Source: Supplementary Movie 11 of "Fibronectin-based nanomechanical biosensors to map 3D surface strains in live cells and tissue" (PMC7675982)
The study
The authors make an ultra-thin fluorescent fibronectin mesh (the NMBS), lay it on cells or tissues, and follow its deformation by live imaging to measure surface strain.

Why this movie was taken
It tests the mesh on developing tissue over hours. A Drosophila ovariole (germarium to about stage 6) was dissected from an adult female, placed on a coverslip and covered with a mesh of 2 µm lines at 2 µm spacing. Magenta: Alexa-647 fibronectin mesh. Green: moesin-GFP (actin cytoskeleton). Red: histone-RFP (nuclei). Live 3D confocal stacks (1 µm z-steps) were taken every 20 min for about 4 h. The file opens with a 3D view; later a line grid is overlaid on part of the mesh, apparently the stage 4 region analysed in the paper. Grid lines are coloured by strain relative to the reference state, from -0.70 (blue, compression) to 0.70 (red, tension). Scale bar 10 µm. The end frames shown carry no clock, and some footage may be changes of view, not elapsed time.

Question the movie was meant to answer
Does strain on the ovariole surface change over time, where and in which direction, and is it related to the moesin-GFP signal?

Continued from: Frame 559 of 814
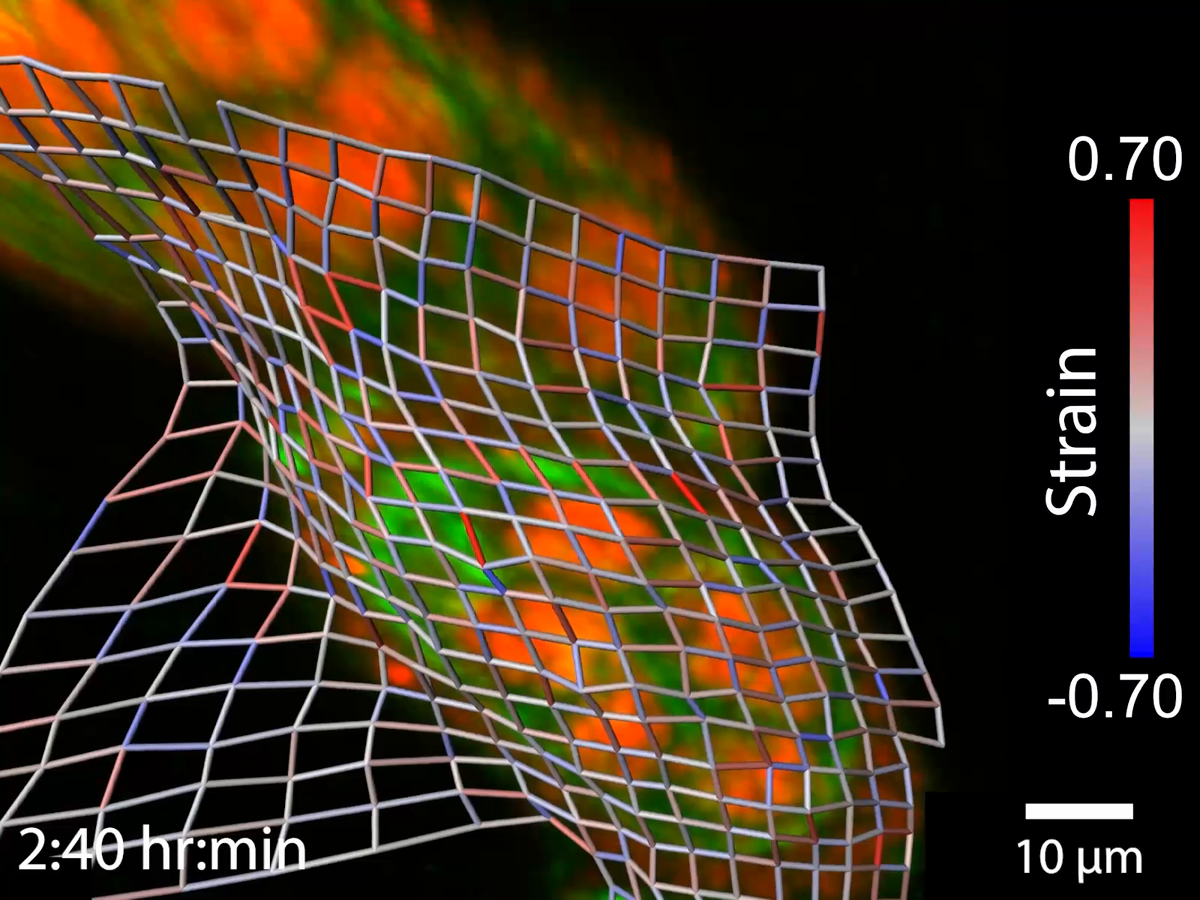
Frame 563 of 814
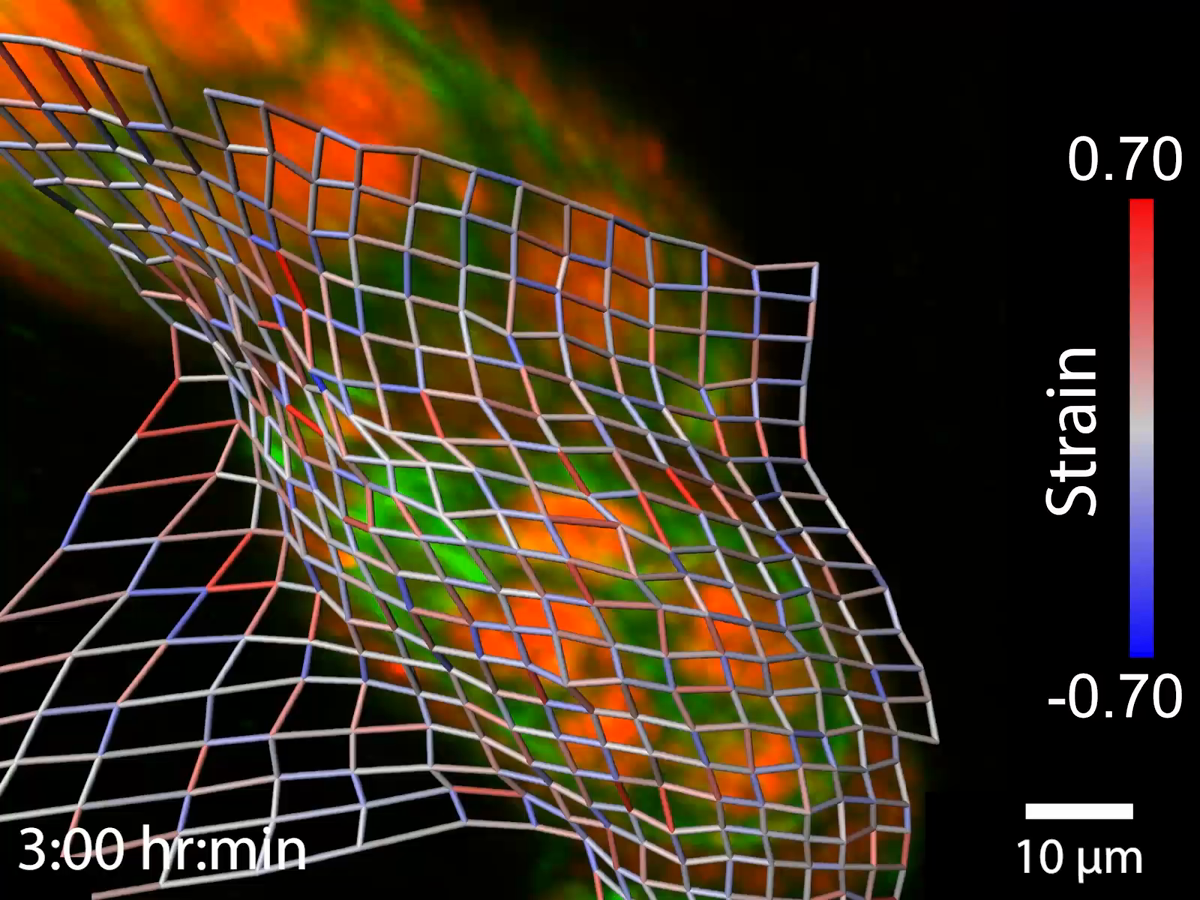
The stretch across the smaller chamber's older-facing end lasts only in part. At 3:00 the segments over the main moesin-GFP patch have returned mostly to near-neutral, while stretch persists in the outer part of the row, including its strongest segment beyond the patch. Moesin-GFP, which had reached farther across this end, is again concentrated toward the junction. A lasting actin redistribution now looks unlikely; tissue tilt or a brief cortical change could explain the reversal. A small follicle cell nucleus on the skirt-side flank has dimmed, as slight roll or a depth shift would cause.

A new group of parallel segments lengthens at the mapped edge of the older chamber, and the skirt stretches more at its junction attachment. Tissue there drifts by 1–2 µm, more than the smaller chamber's far flank, so uneven motion against a tethered mesh probably contributes. At the junction, adjoining strong stretch and shortening again suggest local slip or tracking error. Nurse cell nuclei keep their arrangement, without clear rotation.

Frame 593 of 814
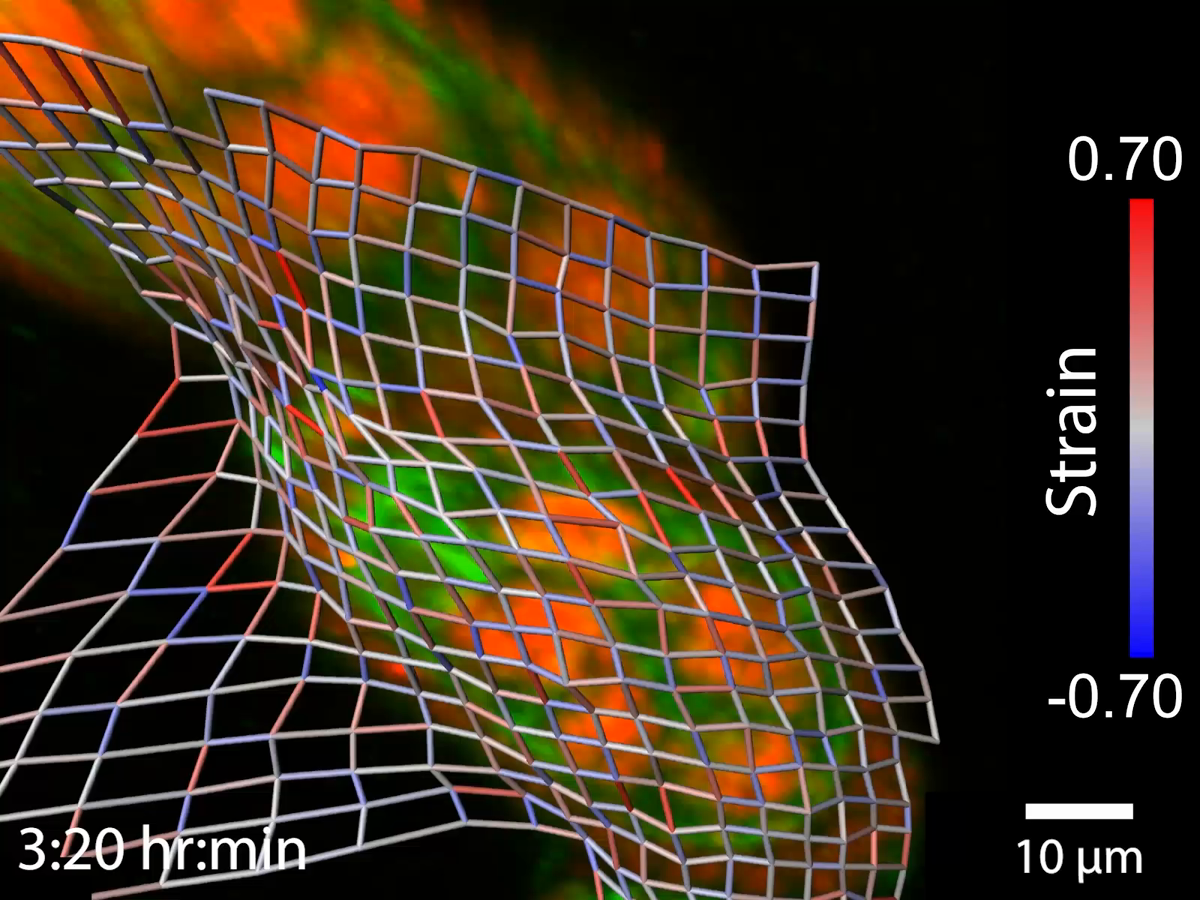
The ovariole shows no resolvable change here, even though the clock now reads 3:20. Nurse cell nuclei, the moesin-GFP patch and the mesh nodes keep their 3:00 positions almost exactly, whereas living tissue drifted 1–3 µm in parts during recent intervals. The clock has probably advanced just before the next sample is drawn, so this should not be taken as another 20 minutes of steady strain, and whether the outer stretch lasts remains open.

The still state does sharpen the actin comparison. The brightest moesin-GFP streak in the smaller chamber, probably follicle cell or oocyte cortex, lies under near-neutral to mildly shortened segments, while the strongest stretch sits beyond the nurse cell nucleus over dimmer moesin-GFP. So stretch does not track actin abundance at this sample. Mild shortening could fit weak cortical contraction, but similar values occur over actin-poor regions and even in the free skirt.

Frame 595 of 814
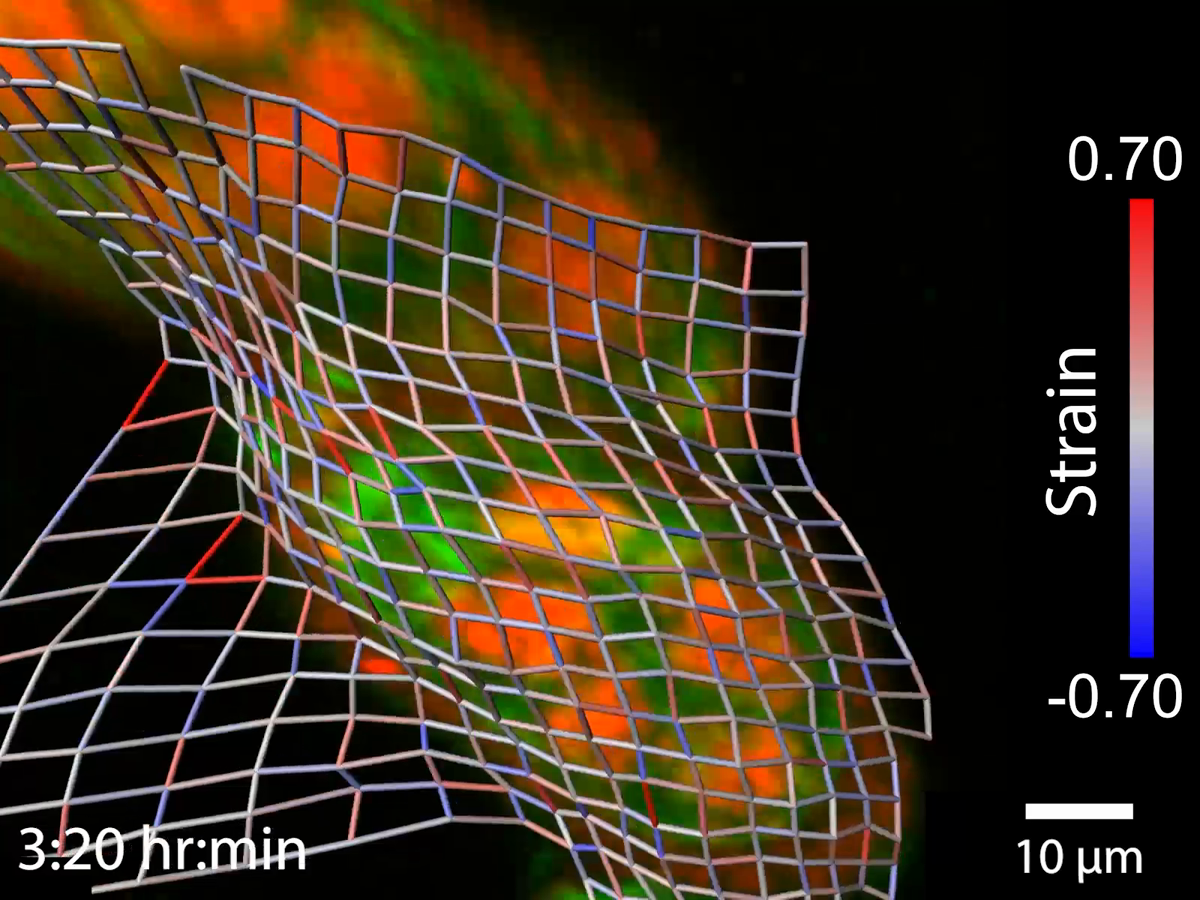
The older-facing end of the smaller chamber loses its outer stretch by 3:20, confirming that the previous view was still the 3:00 state. The strongest segment beyond the moesin-GFP patch is now only mildly lengthened, and the stretched group at the older chamber's mapped edge has returned to near neutral. Several segments running along the ovariole now stretch at the patch's junction-side margin, beside shortened ones over the patch. Strain therefore moves around rather than accumulating.

Tissue and mesh toward the older chamber shift by about 2 µm, while the smaller chamber's far flank moves about 1 µm or less. Stretch strengthens in the skirt at its junction attachment, as uneven drift against a tethered mesh would predict.

A follicle cell nucleus brightens again on the skirt-side flank, and moesin-GFP overlaps the nearest nurse cell nucleus more. Slight roll or a depth shift probably explains both, leaving the stretch beside the patch weak evidence for actin-driven strain. Nurse cell nuclei keep their arrangement, without clear rotation.

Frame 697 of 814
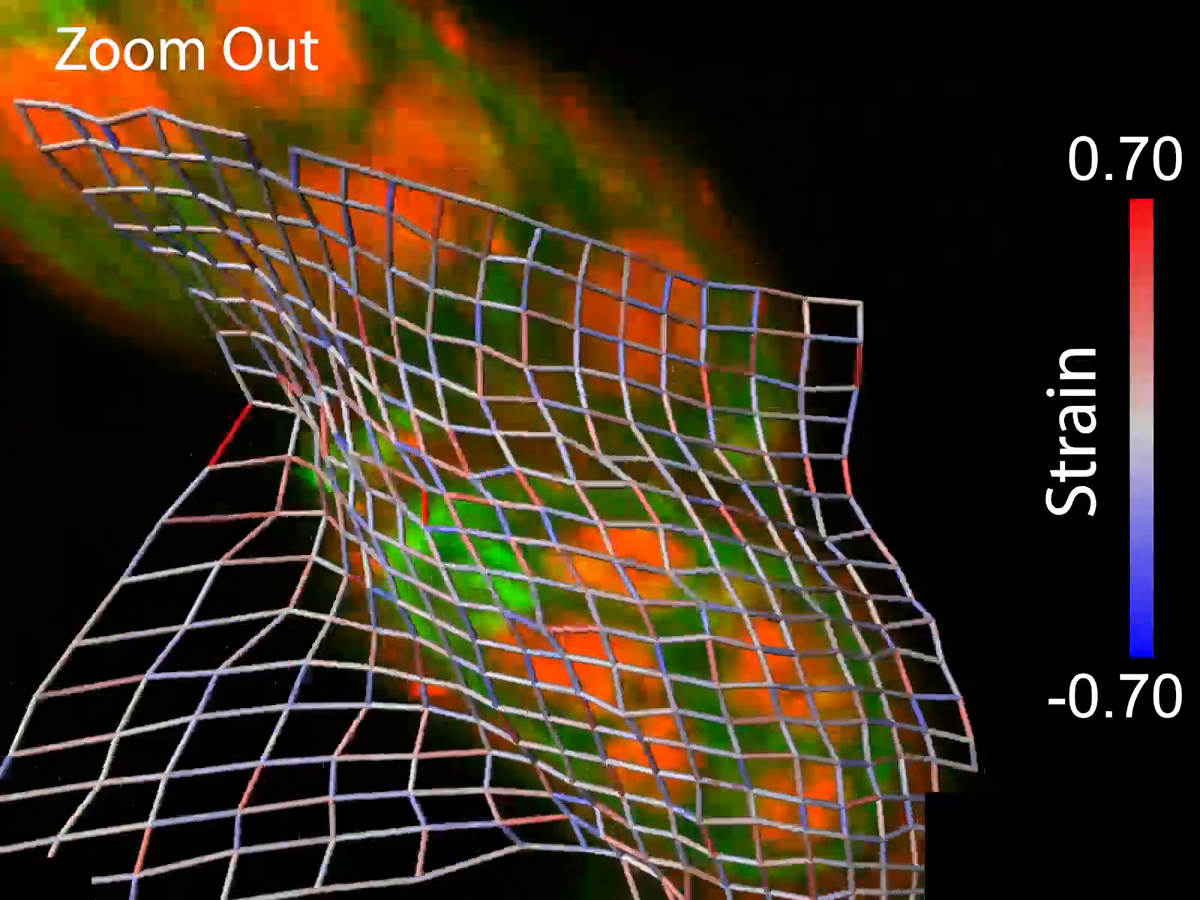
The junction's strong stretch is reversible. By 3:40 the skirt's stretch at its attachment has largely eased, as that attachment continues its drift about 2–3 µm toward the skirt while the smaller chamber's far flank barely moves. That fits a hanging mesh slackening, better than tissue building up tension. The 3:20 stretch beside the moesin-GFP patch also fades. A strongly stretched segment now lies within the patch next to shortened ones, so a slipping or misplaced node remains plausible. The nearest nurse cell nucleus overlaps moesin-GFP less again, consistent with slight roll.

After 3:40 the record is rewound through every sample to the neutral time zero, then starts forward again and has reached the 1:00 state, so later movement is not new development. Seen from one viewpoint, the rewind shows that by 3:40 the older chamber's mapped edge had drifted about 25 µm in projection and the smaller chamber's far flank about 7 µm. The smaller chamber's nuclei spread apart by about a quarter without turning. However, each nucleus also looks 10–15% larger, and the free skirt widens by a similar amount, so much of this is probably tissue rising toward the viewer rather than growth.

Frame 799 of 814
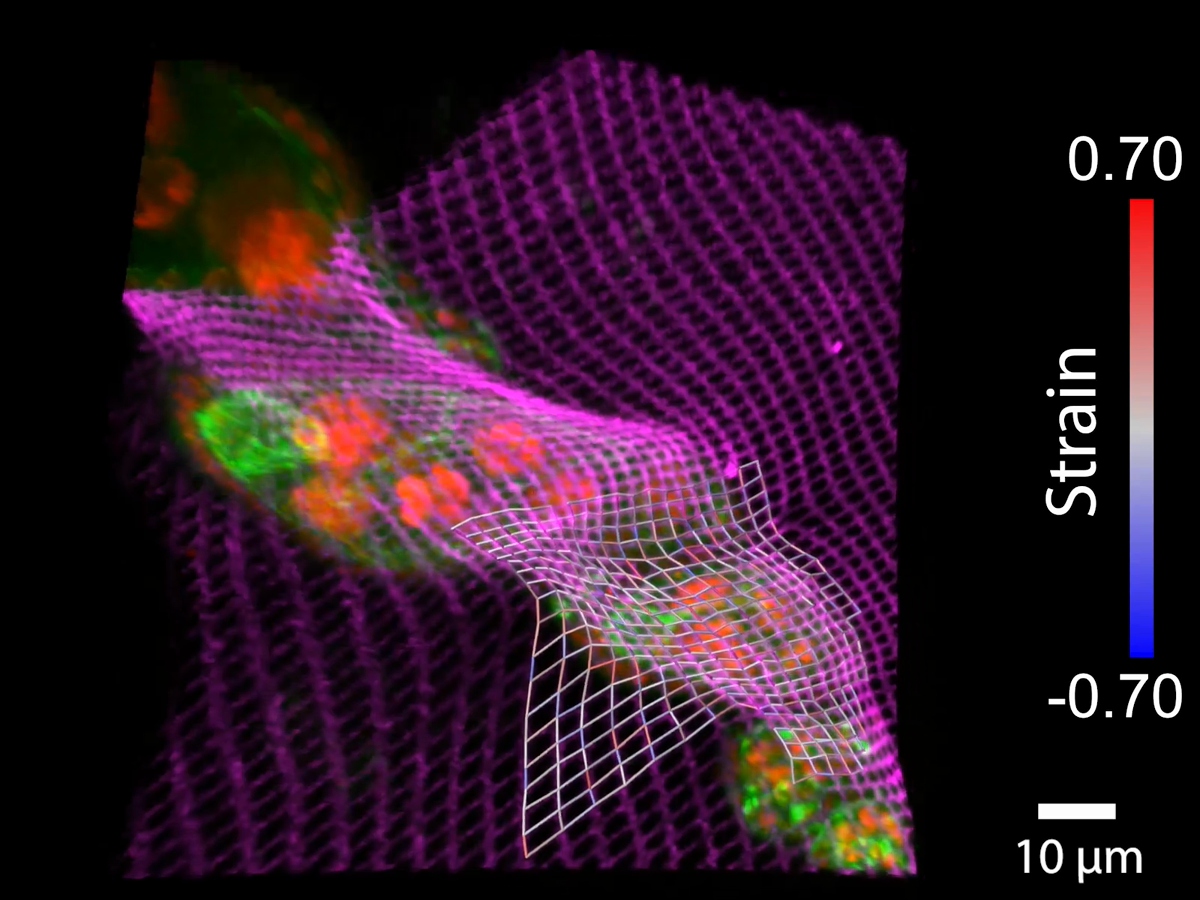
The ovariole shows no new development here: the replay runs forward from 1:00 to 3:40 without a clock, then the view zooms out and the mesh returns, so shifts in nuclei and strain cannot be read as elapsed growth. Strong stretch at the skirt's attachment returns with the replayed 3:20 sample and eases at 3:40, as it did the first time.

The wider view restores the age series. Nurse cell nuclei enlarge steadily from the mapped chamber to the next and the oldest, with diameters in a ratio of roughly 1 : 1.5 : 1.8, which fits continued endoreplication. In the middle chamber, the moesin-GFP-rich region fills the older-facing end inside a row of small follicle cell nuclei. Optical sections of the same ovariole show it as the outline of a single germline cell with a faint nucleus, so it is the oocyte and not the follicle cells alone.

Mapped strain stays mostly mild and mixed, with no lasting contraction or stretch. The mesh crowds most around the constrictions and flanks, as when first draped.

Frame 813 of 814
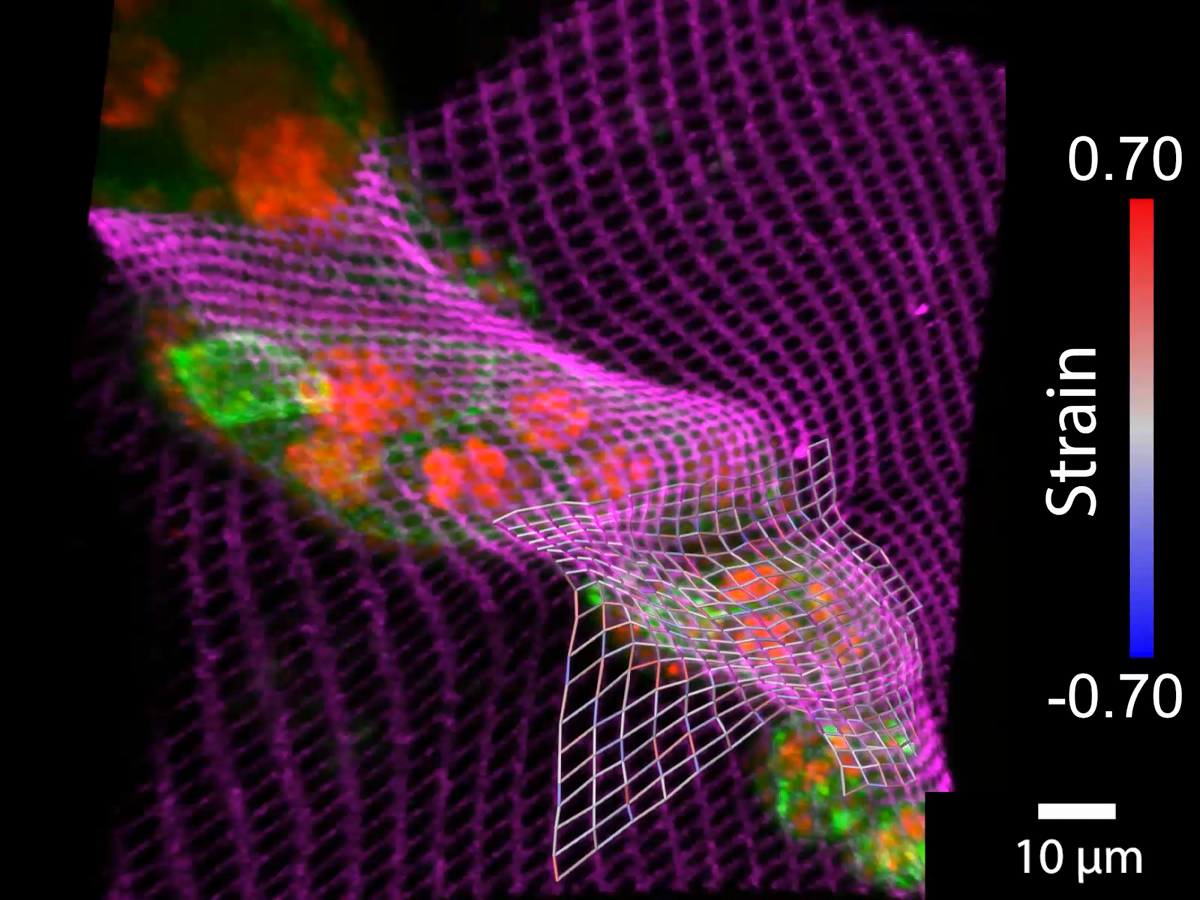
The ovariole shows no resolvable growth, rotation or contraction as the movie closes: nurse cell nuclei, moesin-GFP and mesh enlarge together as the view zooms in, keeping their arrangement. The scale bar stays fixed while tissue features enlarge by about a fifth, so absolute sizes cannot be read from these closing views, although the increase in nuclear size with chamber age remains.

In the middle chamber, a small ring lies where the oocyte meets a nurse cell nucleus. It is probably an actin-lined ring canal feeding the oocyte, because optical sections of the same ovariole show small moesin-GFP rings on this boundary; its histone-RFP comes most likely from the nucleus it overlaps in projection.

Segments over the smaller chamber remain mostly mild and mixed, including over its moesin-GFP patch. Across the movie, surface strain changed locally and reversibly, with some brief lengthening along the ovariole near the junction. The typical segment stayed within a few hundredths of zero strain in both mesh directions, so there was no sustained direction, nor a convincing actin match. Drift, tethering and node error probably contributed, so small follicle cell contractions remain possible but unproven.

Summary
An ovariole is an age series of egg chambers, each a germline cyst wrapped in follicular epithelium and basement membrane. The fibronectin mesh lies outside this wall and reports surface deformation where it adheres, not force. Frames 1–281 change the view or add mapping; 0:00 sets the draped mesh as the zero-strain reference.

By 0:20–0:40, small patches stretch and shorten, often side by side. Some stretch along the ovariole appears at the junction by 2:00 and across the smaller chamber's older-facing end at 2:40. The latter partly fades at 3:00 and more at 3:20, while skirt stretch rises at 3:20 and eases by 3:40. Tissue and free skirt drift throughout, unevenly: by 3:40 the mapped edge on the older chamber has moved about 25 µm in projection, the smaller chamber's far flank about 7 µm. Nurse cell nuclei keep their arrangement. After 3:40 the record rewinds to 0:00, replays forward and zooms out; none of this is development.

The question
Partly. Segment strain does change over time, in scattered patches rather than as sustained tension or compression (frames 341, 469, 563). The typical segment over the tissue stays within a few hundredths of zero in both mesh directions at every sample. The most organised stretch runs along the ovariole near the junction and the smaller chamber's older-facing end (469, 531), but uneven drift, mesh tethering and node error could contribute. No consistent direction is established. Muscle contraction cannot be excluded: isolated ovarioles contract about three times a minute (PMC1526757), far too fast for 20-minute samples.

I see no convincing link with moesin-GFP: mixed strain overlies its patch at 0:40, and at 3:00 the strongest stretch near it lies beyond its brightest part. The bright patch is also mostly oocyte cortex, below the follicle cells that the mesh touches, so this is not a fair test of follicle cell actin. Moesin-GFP reports F-actin, not contractility, so actomyosin-driven strain is not excluded.

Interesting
1. Chamber rotation is not evident: from 0:00 to 3:40 the smaller chamber's nuclei keep their pattern. This need not mean damage. In other work only about a quarter of stage 2–4 chambers rotated, and those not rotating stayed still until stage 5, whereas all stage 5–8 chambers rotated (PMC5507772). I am confident of the observation, unsure of the cause. Imaging the older chamber with and without mesh every 1–2 minutes would show whether the mesh stops rotation.

2. The mapped tissue seems to expand, but probably does not. In projection its ends separate by about a fifth over 3:40, yet each nucleus also looks 10–15% larger, the free skirt widens similarly, and typical segment strain stays near zero. Tissue rising toward the viewer and tilting, more at the older chamber, fits better than growth; confidence is moderate. Three-dimensional arc lengths and a fixed coverslip marker would test it.

3. Moesin-GFP enriches at the older-facing end of two chambers. Optical sections of the same ovariole show it outlining one posterior germline cell with a faint nucleus, the oocyte; confidence is high. A ring beside it (frames 1, 813) is probably a ring canal, since similar rings lie on that boundary in the sections; confidence is moderate. Orb and Hts-RC staining would test both.

